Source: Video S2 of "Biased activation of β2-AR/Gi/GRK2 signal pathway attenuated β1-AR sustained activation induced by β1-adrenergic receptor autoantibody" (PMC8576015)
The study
The authors examine how β1-AA, an autoantibody against the β1-adrenergic receptor found in some heart failure patients, affects receptor signalling and endocytosis in heart muscle cells, and what part the β2-adrenergic receptor plays.

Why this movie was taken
It belongs to the basic tests of the mouse monoclonal β1-AA (10⁻⁷ M in the text). HL-1 cells, a mouse cardiac muscle line, were loaded with the calcium dye Fluo-4 (10 µM, 90 min; green, brighter when calcium rises) and filmed by confocal microscopy (UltraVIEW VoX). Single panel, 160 frames, 512 by 512 pixels. The paper mentions observation to 300 s, but the frame interval, the moment of antibody addition and the scale are not given for this file.

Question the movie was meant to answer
Does calcium inside HL-1 cells change when β1-AA is given, and if so, with what time course?

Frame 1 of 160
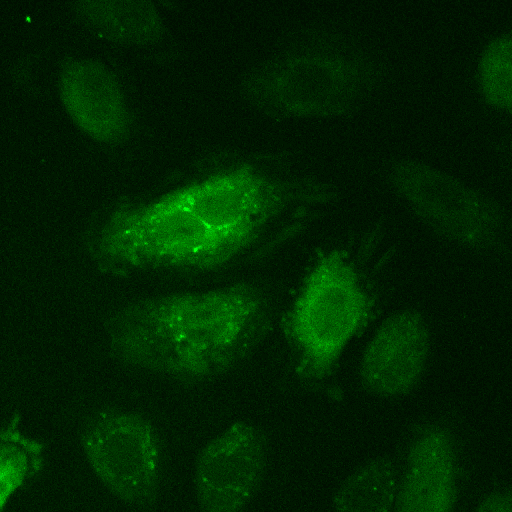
HL-1 cells, a mouse atrial muscle line, normally keep cytosolic calcium low by pumping it into the sarcoplasmic reticulum with SERCA and out across the plasma membrane. When excited, they admit calcium through L-type channels, which triggers further release through ryanodine receptors. In cardiomyocytes, the β1-adrenergic receptor amplifies this cycle through Gs, cAMP and PKA, which phosphorylates the channels and phospholamban. The experiment asks whether an antibody gripping that receptor can also raise calcium, and whether the rise lasts or fades.

Most cells here look quiet, with weak Fluo-4 signal in cytoplasm and nucleus, consistent with low resting calcium. The cells are sparse and mostly separate, so little gap-junctional spread is expected. A few are brighter, notably one that appears binucleate, with signal concentrated in a seam between its nuclei, and a neighbour with a knobbly, blebbed margin. They may hold more calcium or simply more dye; Fluo-4 is not ratiometric, so each cell is best compared with itself. The perinuclear puncta are probably dye trapped in organelles after the long loading, rather than calcium sparks, though one frame cannot decide. It also cannot show whether antibody is already present, so this is only a provisional baseline.

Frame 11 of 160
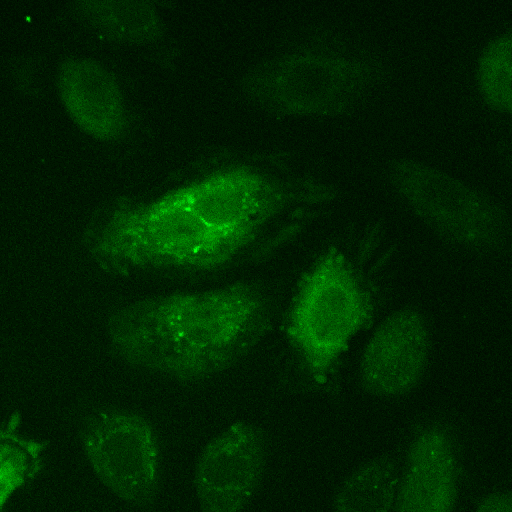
The HL-1 cells are still holding cytosolic calcium near its starting level: none brightens relative to itself, in cytoplasm or nucleus, and no wave crosses a cell. Extrusion and SERCA uptake are presumably still balancing entry and leak. Either the antibody has not arrived, or receptor signalling has not yet altered that balance. Most cells dim slowly and smoothly, the larger nuclei by up to about a tenth, which is most simply bleaching of Fluo-4 and sets the pace at which an unchanging cell fades here.

The bright puncta and the seam between the two nuclei largely stay in place across successive frames. Calcium sparks last only tens of milliseconds and would not persist like this, so dye held in organelles or membrane folds is now the better reading.

What does move is the cell surface. The blebbed cell reshapes its knobs, and its lower end narrows to a tip bearing a rounded bleb, while its overall signal stays nearly steady. Cortical actomyosin is probably pushing cytoplasm into weakly attached membrane, without needing a cell-wide calcium rise. As it was under way from the first frame, with the addition time unknown, it cannot be linked to β1-AA.

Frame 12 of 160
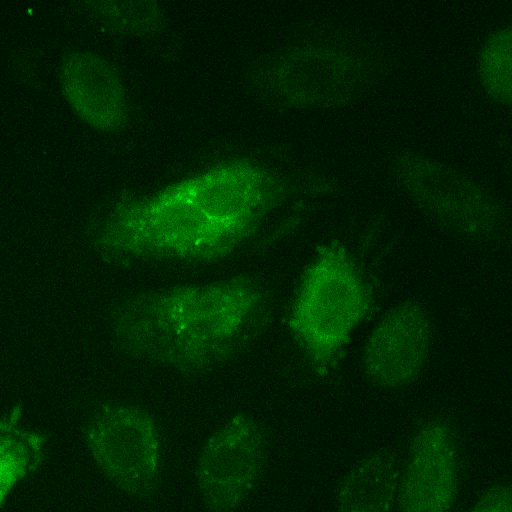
The HL-1 cells still show no calcium response. Fluo-4 signal stays within a few percent of its previous level, nuclei slightly up and granular cytoplasm slightly down, so calcium entry and removal probably remain balanced.

All the cells and a loose speck shift together in this single frame step, while thin basal processes fade, puncta soften and the blebbed cell's nucleus stands out less from its cytoplasm. The dish moved and the focal plane probably rose off the cell base, which by itself would favour nuclei a little. The cells themselves did not crawl or contract. Adding antibody could jolt the dish this way, making this a candidate time for its arrival, but nothing here confirms it. If it was added now, binding, cAMP build-up and PKA phosphorylation would all have to come before any rise in calcium, so a quiet first frame would not argue against β1-AA acting.

The blebbed cell shows more knobs at its upper end and a broader lower end, but a different optical slice could produce both, so new blebbing cannot be claimed. Dimmer puncta in its neighbour likewise need not mean calcium leaving organelles.

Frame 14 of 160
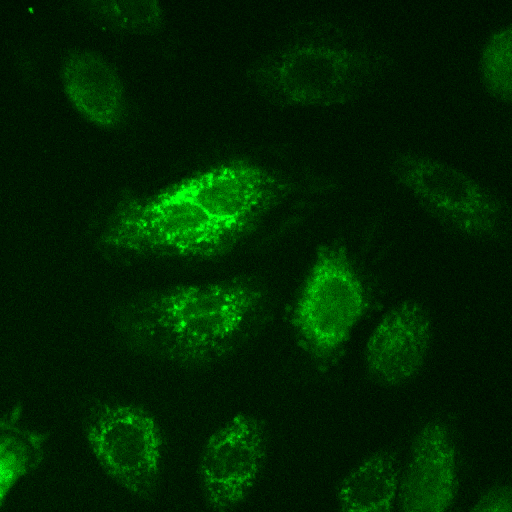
The HL-1 cells show their first large change: between frames 13 and 14 Fluo-4 signal jumps by roughly 40 to 120% in granules around the nuclei, while nuclei gain only about 10 to 30%. In ventricular myocytes calcium diffuses from cytosol into the nucleus through nuclear pores, and β-adrenergic stimulation raised both almost equally (PMC6373492). The granular excess therefore probably comes from dye inside organelles, perhaps mitochondria taking up calcium through the uniporter, or endoplasmic reticulum. The nuclear gain could be a smaller cytosolic rise, or light from granules above and below.

Granules brighten together in cells that barely touch, with no wave passing between them, which points to a shared cause. A stronger excitation light does not fit, because the empty background, the loose speck and the very bright cell at the field's edge hardly change. A focal shift alone also fits poorly: the basal processes had already faded by frame 13 and fade no further as the granules appear. A stimulus reaching the whole dish is more likely, whether β1-AA or the jolt that moved the cells. A calcium gain in organelles is therefore plausible, while a rise in free cytosolic calcium is less secure.

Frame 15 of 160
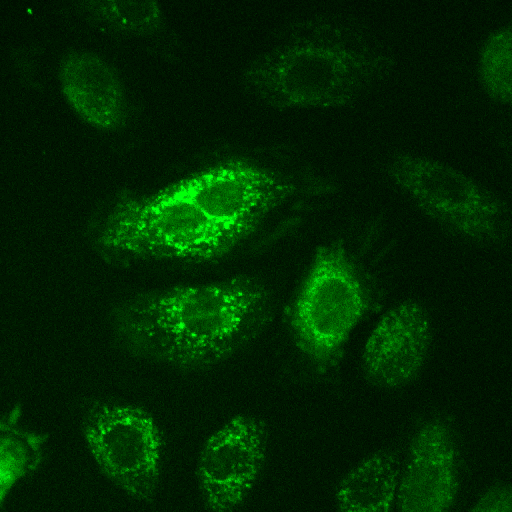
The HL-1 cells brighten a little further in their granules, by about 10 to 25% over frame 14, while most nuclei slip back slightly yet stay roughly 10 to 30% above frame 11. In the binucleate cell and the cell below it, granules crowd the nuclear borders and the nuclei look comparatively dim. Calcium-loaded mitochondria or dye-filled endoplasmic reticulum could look like this; Fluo-4 alone cannot separate them.

Thin basal processes reappear and regain just the brightness they had at frame 11, so the focal plane is probably back near its original height. Granules that were faint there before are now strong, which makes a lasting calcium gain in organelles more likely than a new optical slice. The same processes argue the other way for the cytosol: they contain cytosol but few granules, and they do not exceed their earlier level, so any rise in free calcium there is small. No wave passes between cells. A β1-AA response acting through cAMP and PKA remains possible, but a mechanical response to the jolt would look similar.

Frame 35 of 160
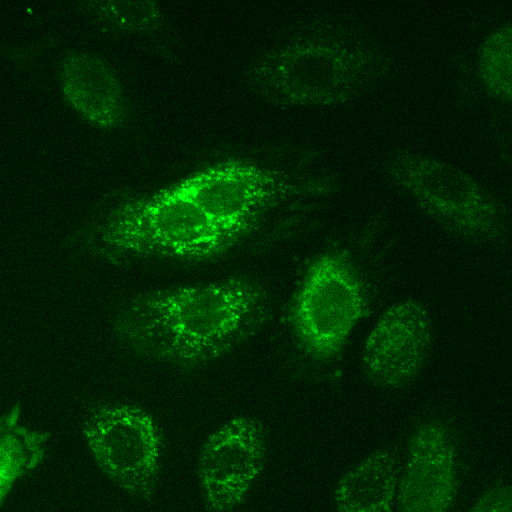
The HL-1 cells hold their granular Fluo-4 gain. After settling by about 5% at frame 16, it stays nearly level to about frame 25 and then drifts slightly down in the binucleate cell, the cell below it and several others. The larger nuclei slide back close to their frame 11 level. Dimming at the pace seen before the step would already have taken them well below that level, so the elevation need not have ended; bleaching is enough to explain the drift. Mitochondria or endoplasmic reticulum that keep their calcium would look like this, whereas a strong cytosolic rise driven by β1-AA is still not evident.

Granules in the binucleate cell rearrange gradually, with a short streak forming near its lower margin, probably organelles moving along the cytoskeleton rather than calcium sparks.

The blebbed cell remains the most active. A rounded bleb swells at its lower end, then shrinks to a small remnant, as its upper tip becomes blunter. This fits membrane detaching from cortex and actomyosin pulling it back. Its nucleus shows no separate calcium pulse as the bleb comes and goes.

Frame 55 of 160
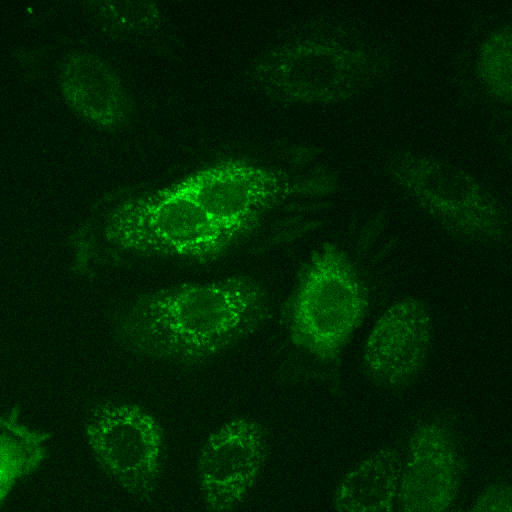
The HL-1 cells show no second calcium event. Granular Fluo-4 signal fades by about 15%, most visibly in the binucleate cell, where the bright patch by the nuclei narrows and the lower streak breaks up. Nuclei fade at least as fast, and both keep close to the pace seen before the step, so bleaching can account for the loss and nothing shows organelles emptying selectively.

The binucleate cell spreads a thin, granule-free sheet from its end farthest from the blebbed cell. The sheet grows stepwise beyond the cell's edge from about frame 40, while the blebbed cell's basal processes stay steady, so this is probably a lamella advancing over the dish, driven by actin, rather than focal drift. Its timing gives no reason to link it to β1-AA.

The blebbed cell goes through another surface cycle. Several rounded blebs cluster at its lower end around frame 42, then shrink or retract, leaving a faint thin extension, while its upper end lengthens into a knobbly tip. Cortical contraction probably drives this. Its nucleus does not brighten as the blebs come and go, so a large calcium pulse is unlikely to be pacing them, although brief or local signals could be missed.

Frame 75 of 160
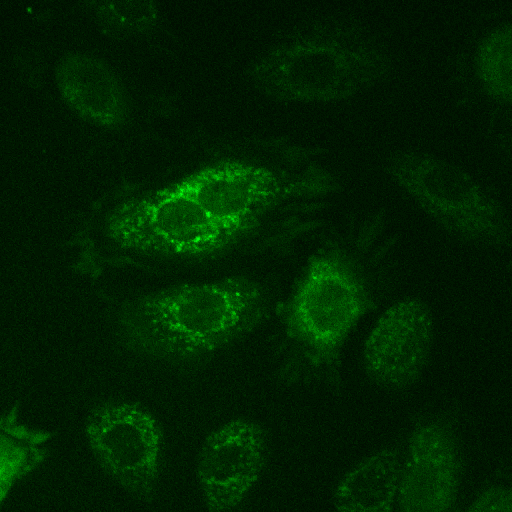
The HL-1 cells still show no new rise in calcium. Granules and nuclei both lose roughly 15 to 20% of their Fluo-4 signal, in the binucleate cell, the cell below it and the blebbed cell alike. A loss shared across compartments and cells is what bleaching predicts, so it says little about whether organelles keep the calcium they may have gained. Brief transients between frames could be missed.

The binucleate cell keeps its thin sheet spread on the dish. It narrows near the cell and extends slightly at its outer corner, while the process at the cell's opposite end remains clear, so actin-driven spreading is probably still being remodelled. The cell beside the blebbed one loses its clear nuclear outline and becomes evenly speckled, so its own optical section has probably changed.

Blebbing in the active cell shifts from its ends to its flank. Small blebs collect along the side facing the binucleate cell's neighbour, and its long upper tip becomes shorter. Cortical detachment and actomyosin contraction are probably moving around the surface, again without matching nuclear brightening.

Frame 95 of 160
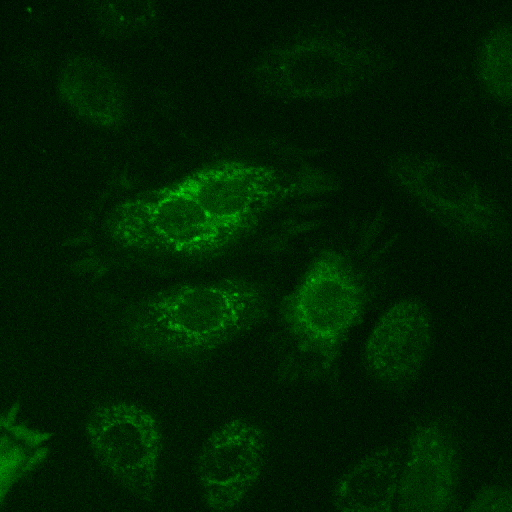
The HL-1 cells still show no new calcium rise; Fluo-4 signal keeps sinking slowly, without a step or wave. Granular cells, the diffuse rounded cell above the binucleate one and the nuclei all lose roughly 12 to 18%. This shared decline favours bleaching over selective organelle release, although falling calcium remains possible. It therefore does not show that an effect of β1-AA has ended: a calcium level that stays raised would still fade on screen as the dye bleaches.

The binucleate cell stops holding a continuous sheet at its far end, which breaks into narrow, separate fingers. The membrane between its adhesions is probably withdrawing, leaving the parts still anchored to the dish.

The blebbed cell's flank protrusion broadens around frame 85, pinches to a small rounded bleb near frame 89, and largely disappears by frame 95. Meanwhile its upper end rounds and its lower tip extends again. Actomyosin probably still drives this cycle, with no accompanying nuclear brightening.

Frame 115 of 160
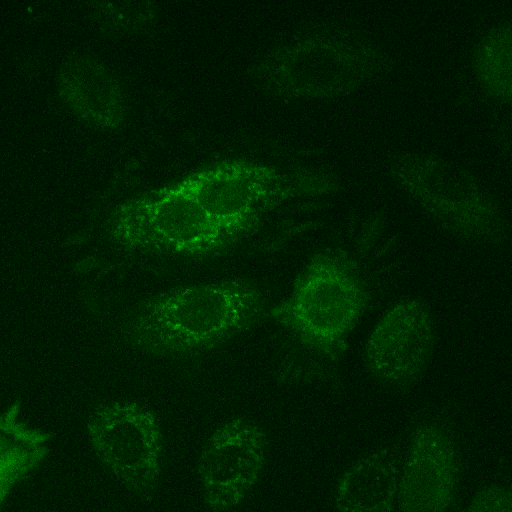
The HL-1 cells mount no new calcium rise: Fluo-4 signal keeps slipping down without a step, pulse or wave. Granules dim by roughly 10% in the binucleate cell and the cell below it, and their nuclei by about 15%, so the granules are not being emptied ahead of the rest of the cell. Bleaching remains the simplest account, and organelles may still hold whatever calcium they gained.

The binucleate cell keeps its separated fingers at the far end without spreading a new sheet, so its margin appears to be anchored rather than advancing.

The blebbed cell sends its activity back to the flank facing the binucleate cell's neighbour. Its lower tip shortens to a small bleb as knobs gather there, two rounded knobs rise on its upper flank and upper end around frame 112, and by frame 115 these are gone and a pointed protrusion stands on the flank. Thin basal extensions below it stay largely in place, so the cell is probably still anchored while actomyosin deforms its upper surface. Its nucleus does not brighten, giving no sign that a sustained calcium rise, or β1-AA, drives this cycle.

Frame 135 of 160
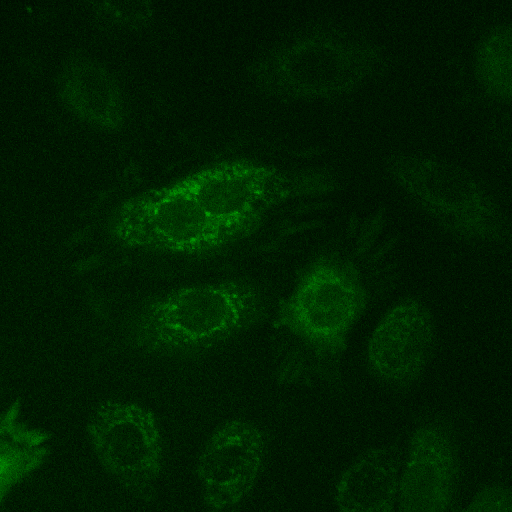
The HL-1 cells mount no new calcium rise, and Fluo-4 signal sinks further without a pulse or wave. The loss spans the granular binucleate cell, the diffuse rounded cell above it and the faint flat cell beside it, and their nuclei fade with them. Such a broad decline still fits bleaching best, though falling calcium is not excluded, and it leaves open whether any earlier calcium gain persists.

In the cell below the binucleate one, a continuous rim now stands out around the nucleus. It has been emerging gradually as scattered outer granules become too faint to see. The rim's share of the cell's signal does not grow, so organelles probably already lay close to the nucleus rather than gathering there now. The cell beside the blebbed one also gains a clearer outline, perhaps through a small focal change.

The blebbed cell draws in its pointed flank protrusion by about frame 125, then puts out a rounded bleb there around frame 130, with a small one left by frame 135. A knob at its upper end around frame 128 also disappears. Actomyosin is probably still retracting detached membrane, without visible nuclear calcium pulses.

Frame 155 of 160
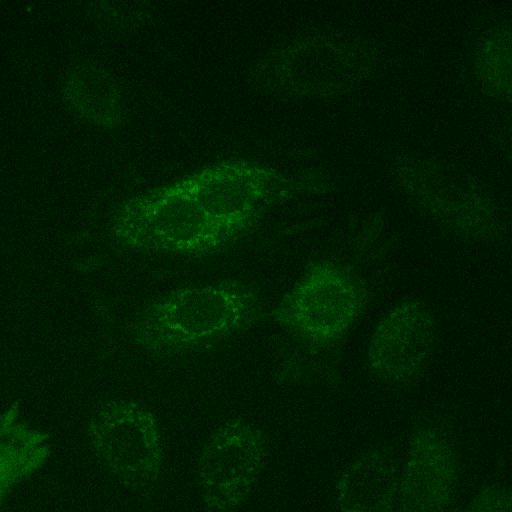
The HL-1 cells approach the end of the recording without a new calcium pulse or wave. Fluo-4 signal slips a further 10 to 15% in the binucleate cell's granules and in most nuclei, and no nucleus brightens, so bleaching remains the simplest account, with falling calcium still possible. The only abrupt rise was the granular step at frame 14. A calcium gain in organelles explains it better than focus alone, but whether β1-AA or the jolt to the dish caused it cannot be settled here. Because the later fading matches the pace before the step, it does not show that the gain has been lost.

The cell below the binucleate one keeps its perinuclear rim while the cell beside the blebbed one loses its outline again, so the rim is a stable arrangement of organelles rather than a passing focal effect.

The blebbed cell raises a small knob at its upper end around frame 142 and loses it by about 148, while its flank bleb gives way to a broader, smoother point. Actomyosin is probably still cycling the surface, with no accompanying nuclear calcium rise.

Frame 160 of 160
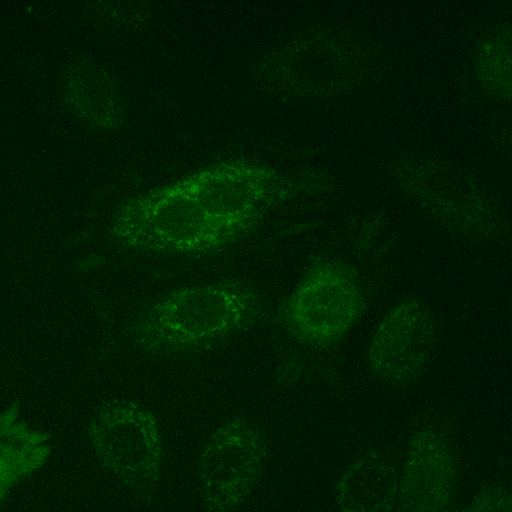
The HL-1 cells end the recording with no late calcium pulse or wave: Fluo-4 signal in granules and nuclei barely changes over these last frames. The cell below the binucleate one keeps its perinuclear rim, so its organelles are holding position.

Only the blebbed cell clearly changes. Its pointed flank flattens over several frames and its outline becomes rounder, while the thin extensions beneath it remain. Actomyosin is probably pulling the membrane back over an anchored base, and the steady nucleus again gives no sign of a calcium trigger.

Over the whole movie, calcium reporting amounts to one abrupt step at frame 14, large in granules and small in nuclei, then a slow decline. The decline runs at much the pace at which cells were already fading before the step, so it probably reflects bleaching and need not mean that calcium fell as receptors desensitised or were internalised. Equally, no further rise is seen. The addition time, an untreated control and a ratiometric dye would help separate a lasting response to β1-AA from an effect of moving the dish.

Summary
HL-1 cells hold cytosolic calcium low through SERCA and membrane extrusion. In cardiomyocytes, β1-receptor signalling through Gs, cAMP and PKA increases calcium entry and cycling. Here the cells stayed quiet through frame 11, fading slowly as Fluo-4 bleached. At frame 12 the whole field shifted and the focal plane moved, consistent with a disturbed dish. Between frames 13 and 14 Fluo-4 signal rose abruptly, by roughly 40 to 120% in granules around the nuclei and by about 10 to 30% in most nuclei. At frame 15 thin basal processes returned to their earlier brightness while the granules stayed bright. The extra signal therefore probably came from calcium gained by dye-containing organelles, with little rise in free cytosolic calcium. The step held to about frame 25, then signal declined everywhere, and by frame 160 most cells were fainter than at the start. No calcium wave or repeated pulse was seen.

One cell blebbed from the start, shifted its protrusions between ends and flank, and finished rounder over thin basal extensions. The binucleate cell spread a thin sheet over the dish from about frame 40, which had broken into fingers by frame 95. Actomyosin and actin probably drove these, without visible nuclear calcium pulses. The frame interval is unknown, so these times cannot be converted to seconds.

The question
The movie answers partly. Fluo-4 signal does change: it fades slowly in frames 1 to 11, steps up at frame 14, peaks at frame 15 and then falls, passing below its pre-step level in most cells by about frame 75 to 95. The fall does not show that calcium returned to rest. Main nuclei lost about 1% per frame before the step and about the same after it, and a loose speck faded similarly. Allowing for that loss, granular signal in several cells would still be raised at frame 75 and perhaps to the end, though such a long extrapolation is uncertain. The movie thus fits one fast step followed by a lasting or slowly fading elevation. It does not show the continuous increase given in the authors' caption, since raw signal never rises after frame 15. Other work does report sustained calcium influx with these antibodies (PMC10531529).

The cause is less secure. A focal shift alone or stronger excitation fits the step poorly, but the jolt itself could have stimulated the cells. The companion norepinephrine movie warns of this: its field lurches at frame 15, cells brighten, nuclei included, and they dim again when the field moves back at frame 17, before a small, slow rise and decline. A vehicle control, a marked addition time and a ratiometric dye are needed to assign the step to β1-AA.

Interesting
First, the granules brightened far more than the nuclei, and thin processes with few granules did not brighten at all. Mitochondria or endoplasmic reticulum may have gained calcium, perhaps after a cytosolic transient too brief to be caught. I am confident of the pattern, moderately confident that focus alone does not explain it, and unsure of the organelle. Mitochondrial and ER calcium sensors, a uniporter blocker and z-stacks with a calcium-insensitive dye would test it.

Second, one cell blebbed before any signal change and later rounded up over anchored extensions. It could be stressed, detaching, entering division or dying; moderate confidence in the behaviour, low in its meaning. Blebbistatin or a ROCK inhibitor would test contractility, while annexin V and DNA dyes would separate death from division.

Third, the binucleate cell spread a sheet well after the calcium step, then left only fingers, while processes near the blebbed cell stayed steady. A lamella probably advanced and withdrew between adhesions. Confidence is moderate, and any link to β1-AA is a guess. An actin marker with paxillin, with and without antibody, would help.

